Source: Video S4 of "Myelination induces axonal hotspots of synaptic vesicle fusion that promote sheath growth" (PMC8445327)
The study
The authors image single neurons in the spinal cord of living, paralysed zebrafish larvae to study how synaptic vesicle fusion along axons relates to their myelination by oligodendrocytes.

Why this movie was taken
To view both in the same cell. One reticulospinal axon co-expresses two reporters. tdTomato-cntn1a (magenta) labels the axon surface but is excluded where myelin covers it, so gaps along the main axon indicate sheaths; labels read "sheath #1", "sheath #2" and "not myelinated". SypHy (synaptophysin with four pHluorins) brightens when a vesicle fuses and its interior is neutralised; some lies on the cell surface and faintly outlines the axon. These neurons have a main axon plus thinner unmyelinated collateral branches bearing presynaptic terminals. The red channel was normally taken once, as a still; SypHy was filmed at about 1 Hz (0.6-2.3 Hz), generally for 5-20 min at 4-5 days post-fertilization (this fish's age is not stated). Arrowheads are the authors' event annotations; the meaning of a yellow one is not stated. Time in min:sec; scale bar 5 µm.

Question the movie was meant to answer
Where and when, if at all, do SypHy events occur in this neuron, relative to its sheaths, bare regions and collaterals?

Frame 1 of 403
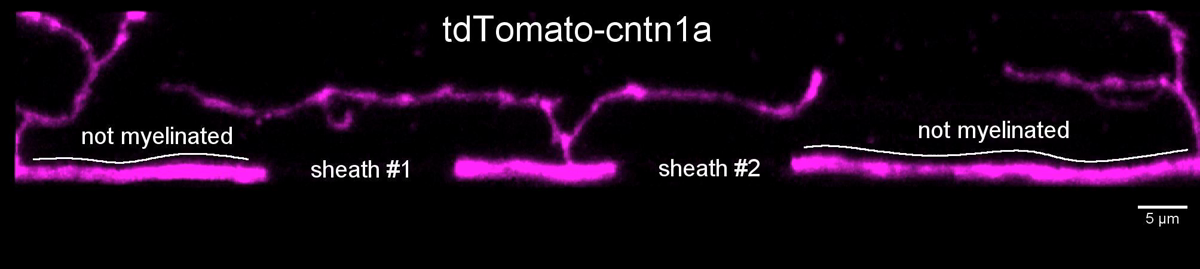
This reticulospinal axon, which carries commands from the brainstem down the spinal cord, is caught partway through myelination. Oligodendrocytes have wrapped two stretches of the main axon, where tdTomato-cntn1a is excluded from the surface, leaving gaps of roughly 17-19 µm. The membrane on either side is still bare and strongly labelled. About 16 µm of bare axon separates the sheaths, far longer than a mature node of Ranvier, so these sheaths are probably young and may still be extending, although one still cannot show growth.

A thin collateral leaves the main axon in that bare interval and splits into two arms running alongside the sheathed stretches; other collaterals arise near both ends of the field. All carry the reporter, consistent with being unmyelinated, and their small swellings may be presynaptic boutons, though this marker cannot establish that.

Normally, action potentials open calcium channels at terminals and vesicles fuse to release transmitter onto target neurons. Vesicles may also fuse along the axon shaft, where released cargo could reach oligodendrocyte processes. SypHy will test this: acid inside vesicles quenches it, and fusion unmasks it. This frame maps only where myelin lies; it says nothing yet about vesicle fusion.

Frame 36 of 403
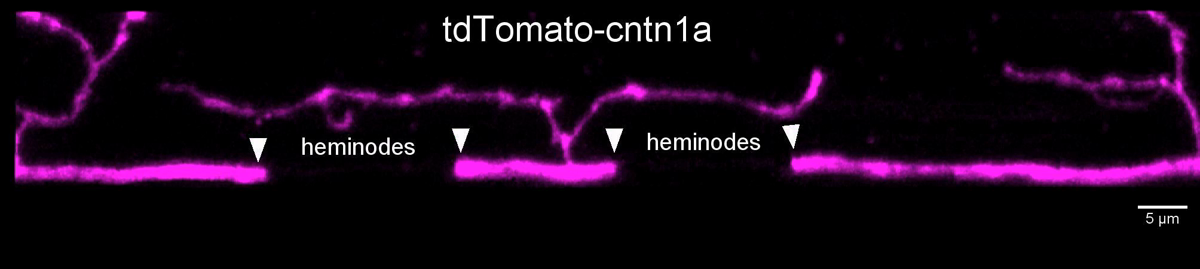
The axon and its sheaths have not changed, since this is the same tdTomato-cntn1a still. The authors now mark four heminodes, the places where each end of the two sheaths meets bare axon. The reporter stops abruptly at all four, so the axon surface switches from exposed to covered over about a micrometre or less.

In other myelinating axons, glial contact at a sheath edge helps gather sodium channels and adhesion proteins into heminodes. When neighbouring sheaths grow toward each other, their heminodes can merge into a node of Ranvier. The two inner heminodes here are still separated by the long bare interval and its collateral, so no compact node has formed between these sheaths. This reporter does not show whether channels have gathered there.

Heminodes matter for the SypHy test because each puts exposed axon directly beside a sheath edge that may still be growing. Cargo released there could probably reach that edge, but no fusion has been shown yet.

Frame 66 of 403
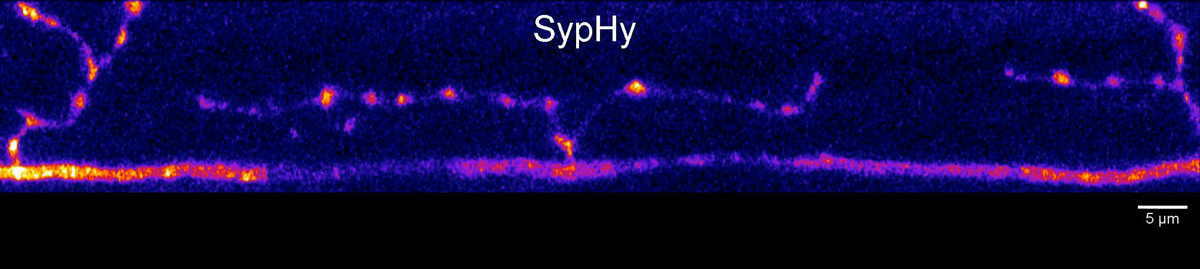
The neuron now shows its resting SypHy distribution. This is a switch of reporter, so the brightness differences from the last view are not fusion events.

Along the collaterals, SypHy gathers into discrete puncta joined by dim stretches, many of them on the swellings noted earlier. That strengthens the idea that these are presynaptic boutons holding vesicle clusters, with some SypHy left on their surface or incompletely quenched inside.

The main axon instead carries a more continuous signal, which fits SypHy spread over its membrane. It is strongest near the collateral base at one end of the field and drops sharply at that sheath's heminode. It stays faint but traceable beneath both sheaths, confirming the axon is continuous there. Covered membrane probably holds less surface SypHy, or the axon is thinner under myelin; this frame cannot separate the two.

Steady brightness does not measure release: fusion would appear as a sudden local rise above this baseline.

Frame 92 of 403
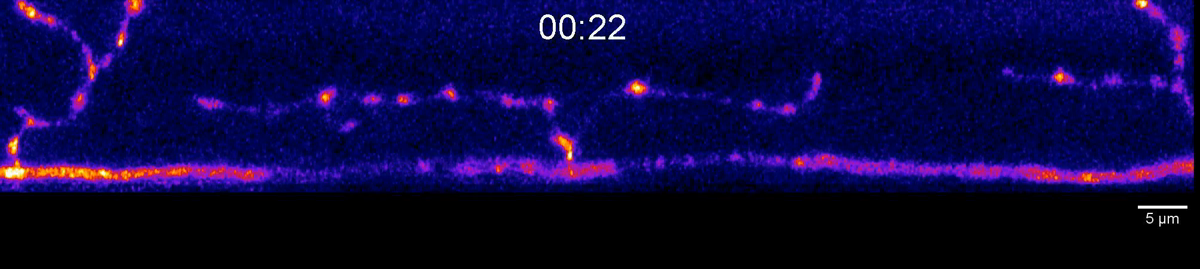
The neuron shows no clear vesicle fusion during these first 22 seconds. Brightness flickers along the bare axon and collaterals, but no site rises abruptly and stays well above its surroundings, and the authors mark no event. Most collateral puncta hold their positions, as expected of vesicle clusters anchored at boutons. Their steadiness fits a low release rate, though single fusions could be lost in the bright baseline or missed between frames.

The faintest axon is the most informative, because it shows transport. A compact SypHy packet passes under sheath #1 at its outer heminode around 4 s, runs roughly 15 µm toward the inner heminode by 14 s, pauses, and creeps about 1 µm further by 22 s. The fast run, about 1.5 µm/s, lies in the usual 1-3 µm/s range of fast axonal transport (PMC10527734). It is therefore probably a motor-driven compartment whose interior is not fully quenched, rather than a fusion. Covered axon still carries traffic, so a bright spot there should appear abruptly and stay put before it suggests release.

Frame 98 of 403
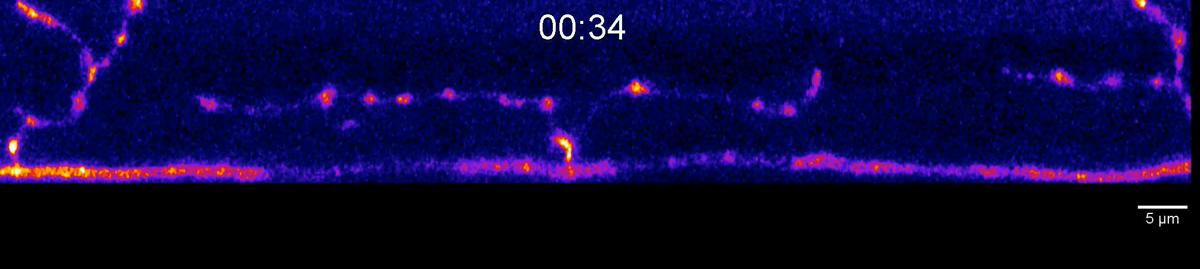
The neuron still shows no convincing vesicle fusion by 34 s. SypHy flickers along the bare axon and collaterals, but no site makes an abrupt, lasting rise. The bases of the central collateral and of the one at the far end of sheath #1 look somewhat brighter late in the interval. Both were already bright and fluctuate between frames, so a small focus change as the fish drifts could explain this as well as exocytosis.

The boutons keep their places along the collaterals, consistent with anchored vesicle pools. The SypHy cluster at the end of the arm beside sheath #1 becomes slightly more compact without a clear brightness jump; vesicles may be rearranging within it, or it may have tilted in focus.

Beneath sheath #1, the travelling packet creeps to within about 2.5 µm of the inner heminode by 24 s and can no longer be followed by about 28 s. It may have re-acidified, spread out or left focus. Its slow advance before fading fits a carrier that has slowed, not release at a fixed site. The sharp SypHy drops at the sheath edges stay in place, as expected over seconds.

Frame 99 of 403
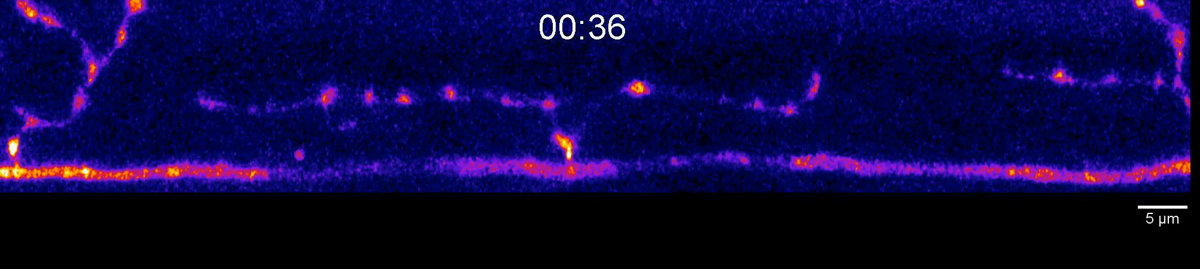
The neuron probably still shows no fusion on its traced main axon, but a compact SypHy-channel spot about 1 µm across has appeared beside sheath #1, absent at 34 s. It sits about 3 µm inside the outer heminode but roughly 2 µm to the side of the axon, toward the collateral arm. Thin, young myelin could not account for that distance, and fusion beneath the sheath should brighten the axon itself, which stays faint there.

The abrupt onset would suit vesicle fusion on a fine branch too dim to trace, yet no such branch visibly reaches the spot. It could also be a particle or cell fragment drifting into focus, or detector noise, although its round, compact shape makes noise less likely. A fusion site should stay put and fade as SypHy is re-acidified or spreads away; a drifting object should move or vanish.

The bare axon and boutons otherwise only flicker, and the outer heminode's sharp SypHy drop holds its place.

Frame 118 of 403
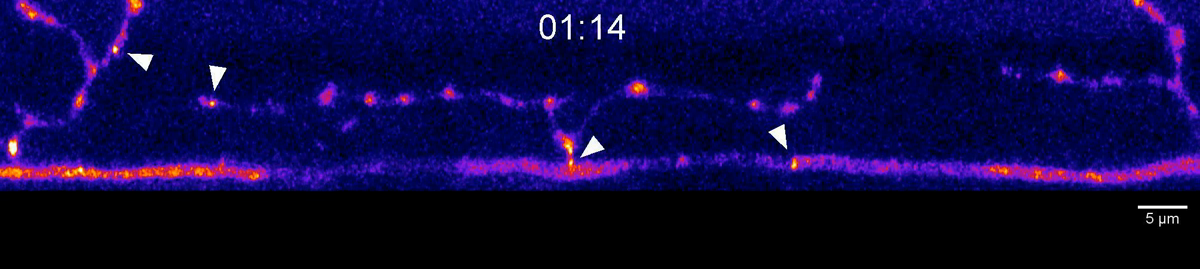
The neuron now shows its first convincing vesicle fusions. The collateral arm beside sheath #1 brightens at its end bouton, marked from 0:50 and brighter still at 1:14. That persistence in place suits fused SypHy awaiting retrieval and re-acidification, and probably reflects transmitter release.

The main axon then joins in: a compact spot brightens at the outer heminode of sheath #2 by 1:06-1:08 and is still there at 1:14. A faint spot lies just inside the sheath edge at 1:04, so the vesicle may have arrived from under the myelin. Fusion here could deliver cargo to the sheath's edge, though this reporter shows neither the cargo nor an oligodendrocyte response. A branch of the collateral near sheath #1's outer end lights abruptly at 1:12. The central collateral's junction with bare axon follows, with a compact spot at 1:14 that was absent 2 s earlier.

Neither covered stretch lights up abruptly. A dim compartment lies about 7 µm inside sheath #2's inner heminode, having drifted there slowly since the first frames, which suits an incompletely quenched carrier. The isolated spot beside sheath #1 is gone by 0:40, favouring a passing particle, although a very brief fusion remains possible.

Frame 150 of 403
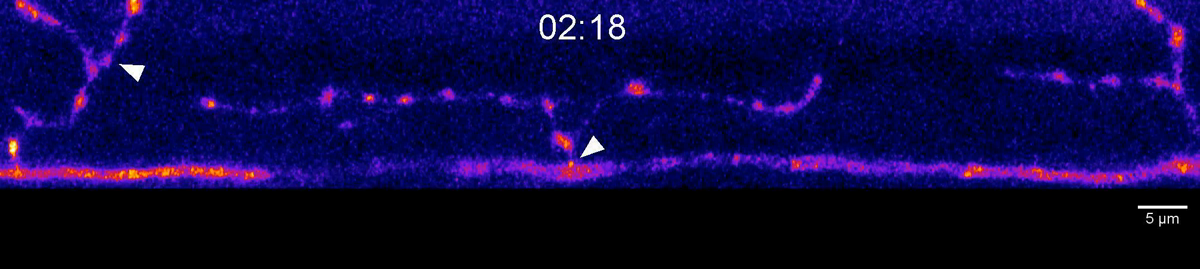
The neuron is now clearing its earlier fusion signals at different rates. At sheath #2's outer heminode, SypHy drops toward baseline by about 1:24-1:30, and the mark is gone by 1:48. The end bouton beside sheath #1 stays bright through 2:08, nearly 80 s after onset, and dims by 2:14. Fading fits retrieval and re-acidification, or spread along the membrane, which could be faster along an open shaft. Repeated fusion could also prolong the bouton's signal.

The event on the outer collateral branch shifts about 1.3 µm toward the branch point by 1:24, then stays there and fades. Fused material may have spread, or a retrieved, still-neutral vesicle may have moved, so a fusion signal need not stay put.

Bare axon beyond sheath #1 brightens at one spot around 1:34 and again from about 1:58 to 2:10, wandering about 1 µm. Repeated fusion or a slowly moving compartment would fit, and it is unmarked. Beneath sheath #2, the dim compartment seen earlier runs about 4.5 µm toward the inner heminode by 1:24, then comes back about 2.5-3 µm by 1:32. Reversal favours motor-driven transport inside the covered axon over release there.

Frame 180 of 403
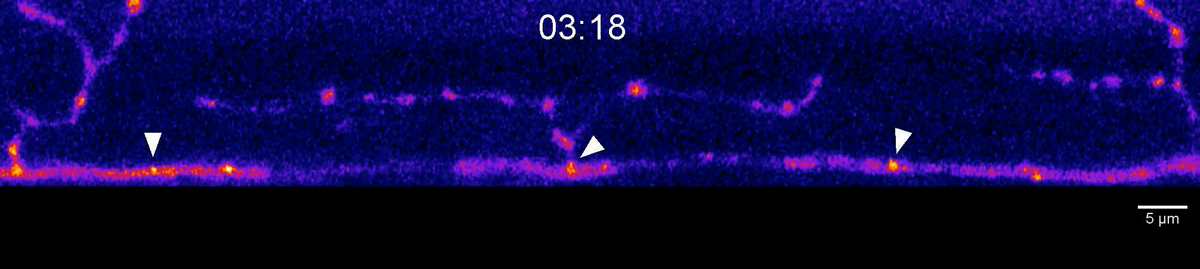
The neuron now releases along open shaft away from the sheath edges. On bare axon about 12 µm beyond sheath #1's outer heminode, a compact SypHy spot absent at 2:38 is bright by 2:42, then stays in place, bright past 2:58 and somewhat dimmer by 3:18. That sharp onset, fixed position and decay are good evidence for vesicle fusion outside a bouton, followed by slow retrieval or re-acidification. At 3:18 the authors also mark a new spot roughly 11 µm beyond sheath #2's outer heminode; whether it stays put is still unseen.

Closer to sheath #1, an unmarked spot creeps about 2 µm toward the heminode between 2:38 and 3:18. It may be a neutral vesicle moving inside the axon. The base of the collateral beyond sheath #1 also brightens by 2:26-2:30 and fluctuates above its earlier level; it is unmarked, so fusion and accumulating vesicles both remain possible.

The end bouton beside sheath #1 has dimmed close to its surroundings, and the outer-branch event has faded. The central collateral's base remains marked and bright after two minutes, suggesting slow clearance or repeated fusion. Beneath sheath #1, a dim compartment that had sat near mid-sheath shifts about 4.5 µm toward the outer heminode by 3:08, again transport rather than release.

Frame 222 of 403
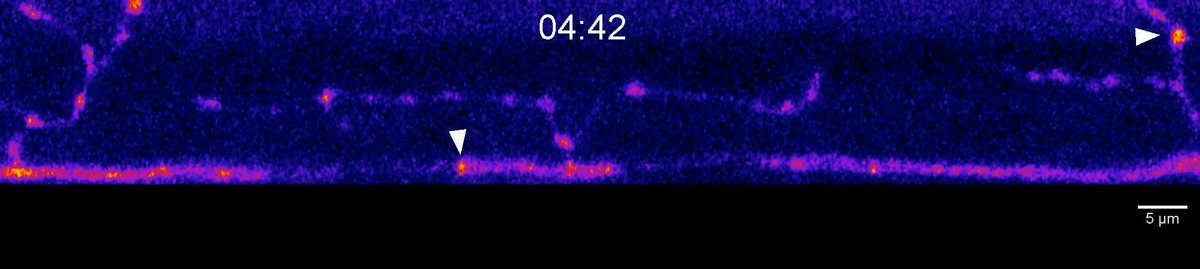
The neuron keeps releasing in scattered places, and one probable fusion product travels. The spot beyond sheath #2 is already moving when it appears: it goes about 3 µm farther from that sheath by 3:32 and another 1.3 µm by 3:36. It then stops, slips back about 1 µm as it dims after 4:00, and is gone by 4:14. A spreading membrane patch should blur, but this stays compact, so it is probably a neutral compartment carried inside the axon. It could be freshly retrieved membrane, or a carrier that never fused.

The arm beside sheath #2 brightens near its tip by 3:38 and fades by 4:28. Bare axon beyond sheath #1 fires again at 4:16, about 1 µm from its 2:42 site, and dims in place by 4:42; two onsets so close together hint at a reused release site. Sheath #1's inner heminode lights up by 4:26-4:28 and stays bright at 4:42, a second sheath edge with a probable fusion. By 4:38 a bouton on the far collateral beyond sheath #2 also brightens; its decay is unseen.

The central collateral's base loses its mark only after 4:28. Beneath sheath #2, a packet runs about 14 µm toward the outer heminode between 4:22 and 4:42, roughly 0.7 µm/s, so covered axon is carrying cargo rather than visibly releasing it.

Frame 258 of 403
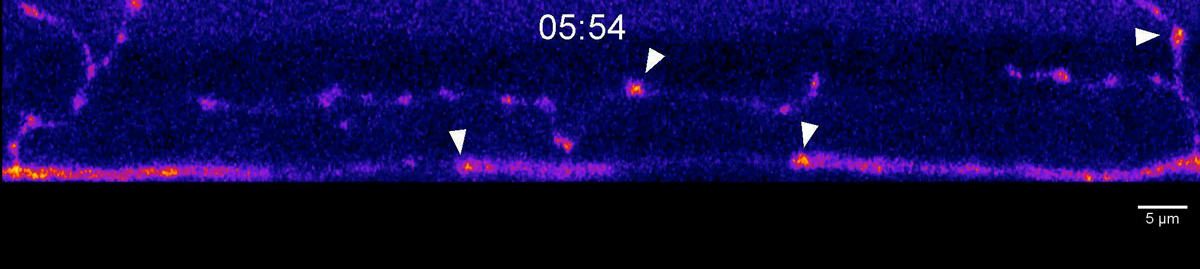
The neuron reuses a sheath edge: sheath #2's outer heminode, the site of the first shaft fusion, brightens again abruptly at 4:58. The new spot lies about 1-1.5 µm out on bare axon, within roughly 1 µm of the first. Two onsets so close hint that vesicles dock there preferentially, perhaps because release or transport machinery collects where myelin begins, though two events cannot prove a hotspot. The packet running beneath sheath #2 reached this heminode at 4:46, 12 s earlier, so traffic may supply vesicles to the site; the timing could also be chance.

This signal is still bright after 54 s, but a second compact spot travels in from bare axon at 5:26-5:30 and joins it, so arriving material prolongs it. Sheath #1's inner heminode has glowed for about 88 s, dimming a little while its centre shifts about 1 µm away from the sheath. Long signals on open shaft weaken my earlier idea that it clears faster than boutons.

Presynaptic release continues too. The far collateral's bouton stays bright for about a minute and has mostly faded by 5:54, when a bouton on the arm beside sheath #2 has just flared (from 5:52); its decay is unseen. The central collateral's base has faded into the bare axon. Covered axon shows no abrupt, stationary event.

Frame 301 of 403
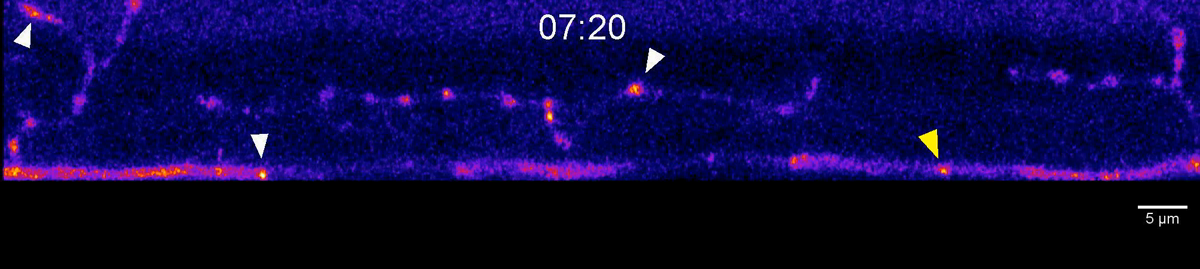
The neuron now adds a third sheath edge to its release sites: SypHy brightens at sheath #1's outer heminode by about 6:28-6:36, intensifies by 7:06 and is still a compact spot at 7:20. Three of the four heminodes have now shown probable fusion, strengthening the idea that vesicles often fuse where myelin begins. The two earlier heminode signals have dimmed by 6:08, so neither is permanent.

Presynaptic release continues: one bouton beside sheath #1 brightens at 6:02 and its mark is gone by 6:28, while the bouton beside sheath #2 stays bright for at least 86 s. Two sites on the far collateral beyond sheath #1 light up by 6:30 and 6:42. About 1 µm from that collateral's base, bare axon shows a very bright stationary spot from 6:40 that is gone by 7:04. The far collateral beyond sheath #2 flares at 6:48.

Transport is just as active. A SypHy packet crosses all 17 µm beneath sheath #2 between 6:46 and 7:02, about 1 µm/s, so the spots there at 6:52 are passing cargo, not fusion. Signal then brightens at the central collateral's base (7:10) and up its stalk (7:14-7:20), probably the same cargo turning into the branch. On bare axon, a compact spot appears 16-17 µm beyond sheath #2 at 7:04 and lies roughly 1 µm nearer by 7:20; the yellow mark probably denotes such mobile events.

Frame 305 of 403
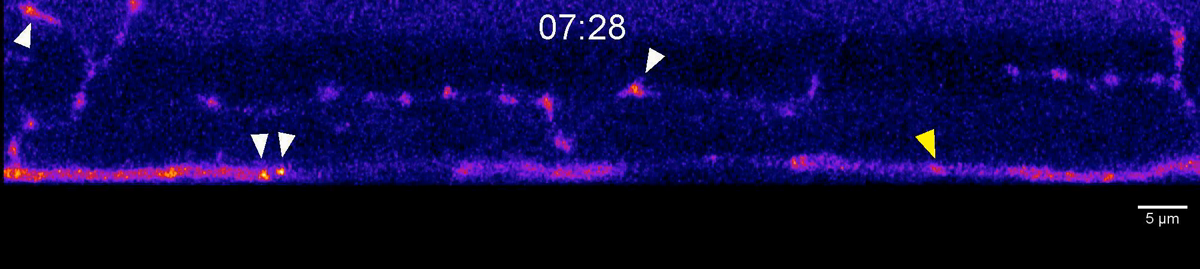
The neuron now shows its best candidate so far for fusion beneath myelin. About 1.5 µm inside sheath #1's outer edge, a SypHy spot absent at 7:22 is faint at 7:24, bright by 7:26 and still in place at 7:28. The outer heminode's spot shines throughout, dimming and broadening only at 7:28, so it has not simply moved inward. A second vesicle probably fused nearby, perhaps into the narrow space under young myelin. A neutral vesicle pausing there is possible, and sheath position comes from an earlier still, so this could be the edge itself. Four seconds is too short to see decay.

On bare axon beyond sheath #2, the yellow-marked spot moves about 1 µm away from the sheath by 7:22, pauses, then returns by almost 2 µm by 7:28. This reversal favours motor-driven transport of a neutral compartment over membrane spread, and supports yellow as the mark for mobile events. It dims as it sets off, which may be re-acidification or simply its light smeared by movement.

In the central collateral, the bright signal climbing the stalk peaks near the fork of its arms at 7:22-7:24 and fades by 7:28, as expected of cargo delivered into the branch. The bouton beside sheath #2 stays bright, so its recovery remains slow.

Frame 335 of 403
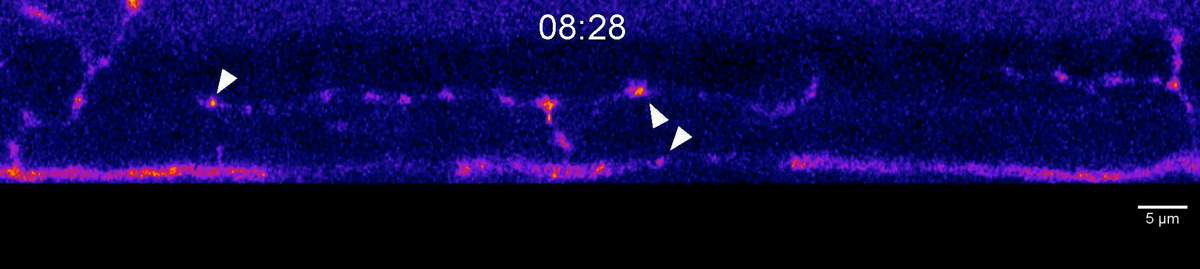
The neuron now gives stronger evidence that vesicles can fuse beneath myelin. Under sheath #2, about 4.5 µm inside its inner heminode, a SypHy spot absent at 7:56 is clear at 7:58 and peaks at 8:00. It then stays within about 0.3 µm, dims to roughly half by 8:20 and is still visible at 8:28. It is too deep to mistake for the edge, and no comparably bright carrier is seen approaching, unlike the packets that crossed this sheath earlier. A fainter spot 5-6 µm deeper persists alongside it, so that one did not move here. A dim carrier losing its acidity without fusing remains possible.

The spot just inside sheath #1's outer edge also fades in place, over about 60 s, which favours fusion over brief transport.

Release at boutons recurs. The bouton beside sheath #2 was dimming until 7:58, then flares on one side by 8:08, so repeated fusion can prolong its signal. The end bouton beside sheath #1, active early on, brightens again by 8:10-8:20.

The yellow-marked compartment travels about 8 µm toward sheath #2 in 18 s, about 0.4 µm/s, suiting motor transport. It stops and is bright again at 7:48, so its earlier dimming need not have been re-acidification, and then fades by 7:56.

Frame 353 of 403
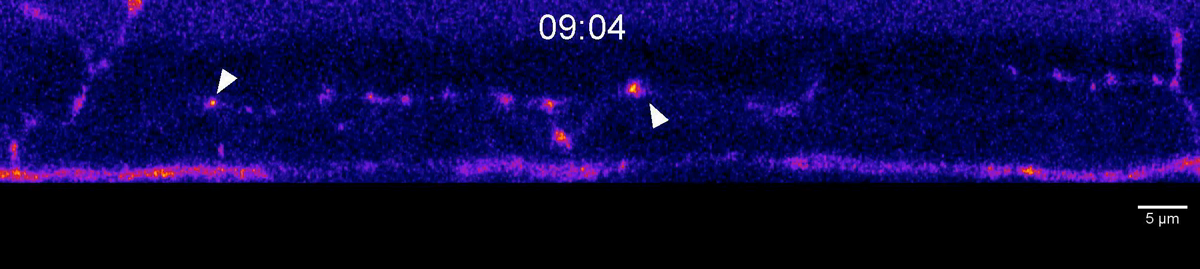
The neuron now moves the SypHy released or unmasked beneath sheath #2. The spot that had dimmed by 8:28 never disappears: it holds its place until 8:36, then travels nearly 4 µm toward the inner heminode by 8:50, about 0.3 µm/s, and stops within about 0.5 µm of the sheath edge through 9:04. Its steps can be followed through 8:46, and it is lost only briefly at 8:48, so this is one compartment carried inside the axon. After an abrupt onset and nearly 40 s in place, the most likely sequence is fusion, retrieval while still neutral, and then transport. A carrier that lost its acidity while paused would look the same, so fusion here is probable, not proven. A fainter spot about 9-10 µm inside this heminode persists through 8:52, then seems to shift deeper under the sheath.

The bouton beside sheath #2 dims by 8:48, then brightens by 8:58 on the side opposite its last flare, which suits another fusion at a neighbouring site within one bouton. The end bouton beside sheath #1 also remains lit, though it fluctuates. A spot on the central collateral's stalk brightens at 9:02-9:04, and distant bare axon beyond sheath #2 brightens by 9:00-9:04, too recently to call fusion.

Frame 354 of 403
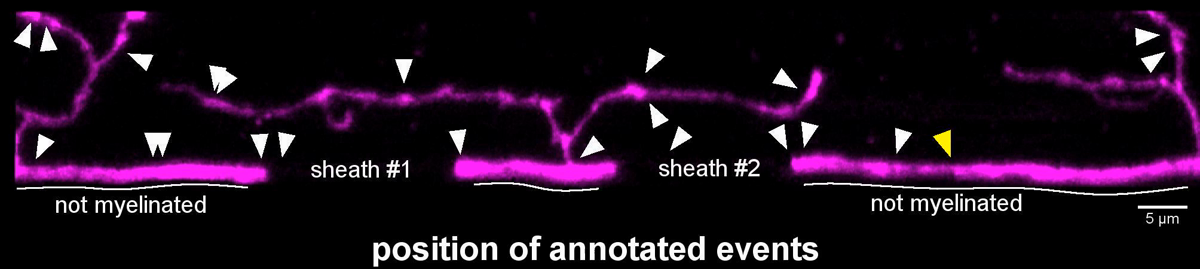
The neuron releases from both of its compartments. This is a summary on the earlier tdTomato-cntn1a still, so no new fusion is shown. Eleven of 23 marks lie on collaterals, as expected of presynaptic boutons, and some sit together, matching the boutons seen to flare repeatedly. The other twelve follow the main axon, mostly its exposed membrane, counting one at the central collateral's base. A third of these lie on exposed axon within about 1.5 µm of a heminode, two of them at sheath #2's outer edge. Sheath #2's inner heminode has none. In this cell, that supports preferential fusion where myelin begins, probably because vesicles or docking machinery gather there, but one axon is a small sample, and two marks also pair up on bare axon far from any edge.

Only two marks seem to point at covered axon: just inside sheath #1's outer edge and several micrometres inside sheath #2. SypHy's dim baseline there should make events easier to detect, so visible release under myelin was rare in these nine minutes. Other reticulospinal axons, with vesicle re-acidification blocked for an hour, accumulated many SypHy hotspots beneath sheaths, the punctate ones mostly near the ends (PMC6739339).

The single yellow mark is the compartment that ran 8 µm along bare axon; the study uses yellow for dynamic events and white for static ones. The spot from 3:18 is marked white although it moved about 4 µm, so the authors apparently counted it as static.

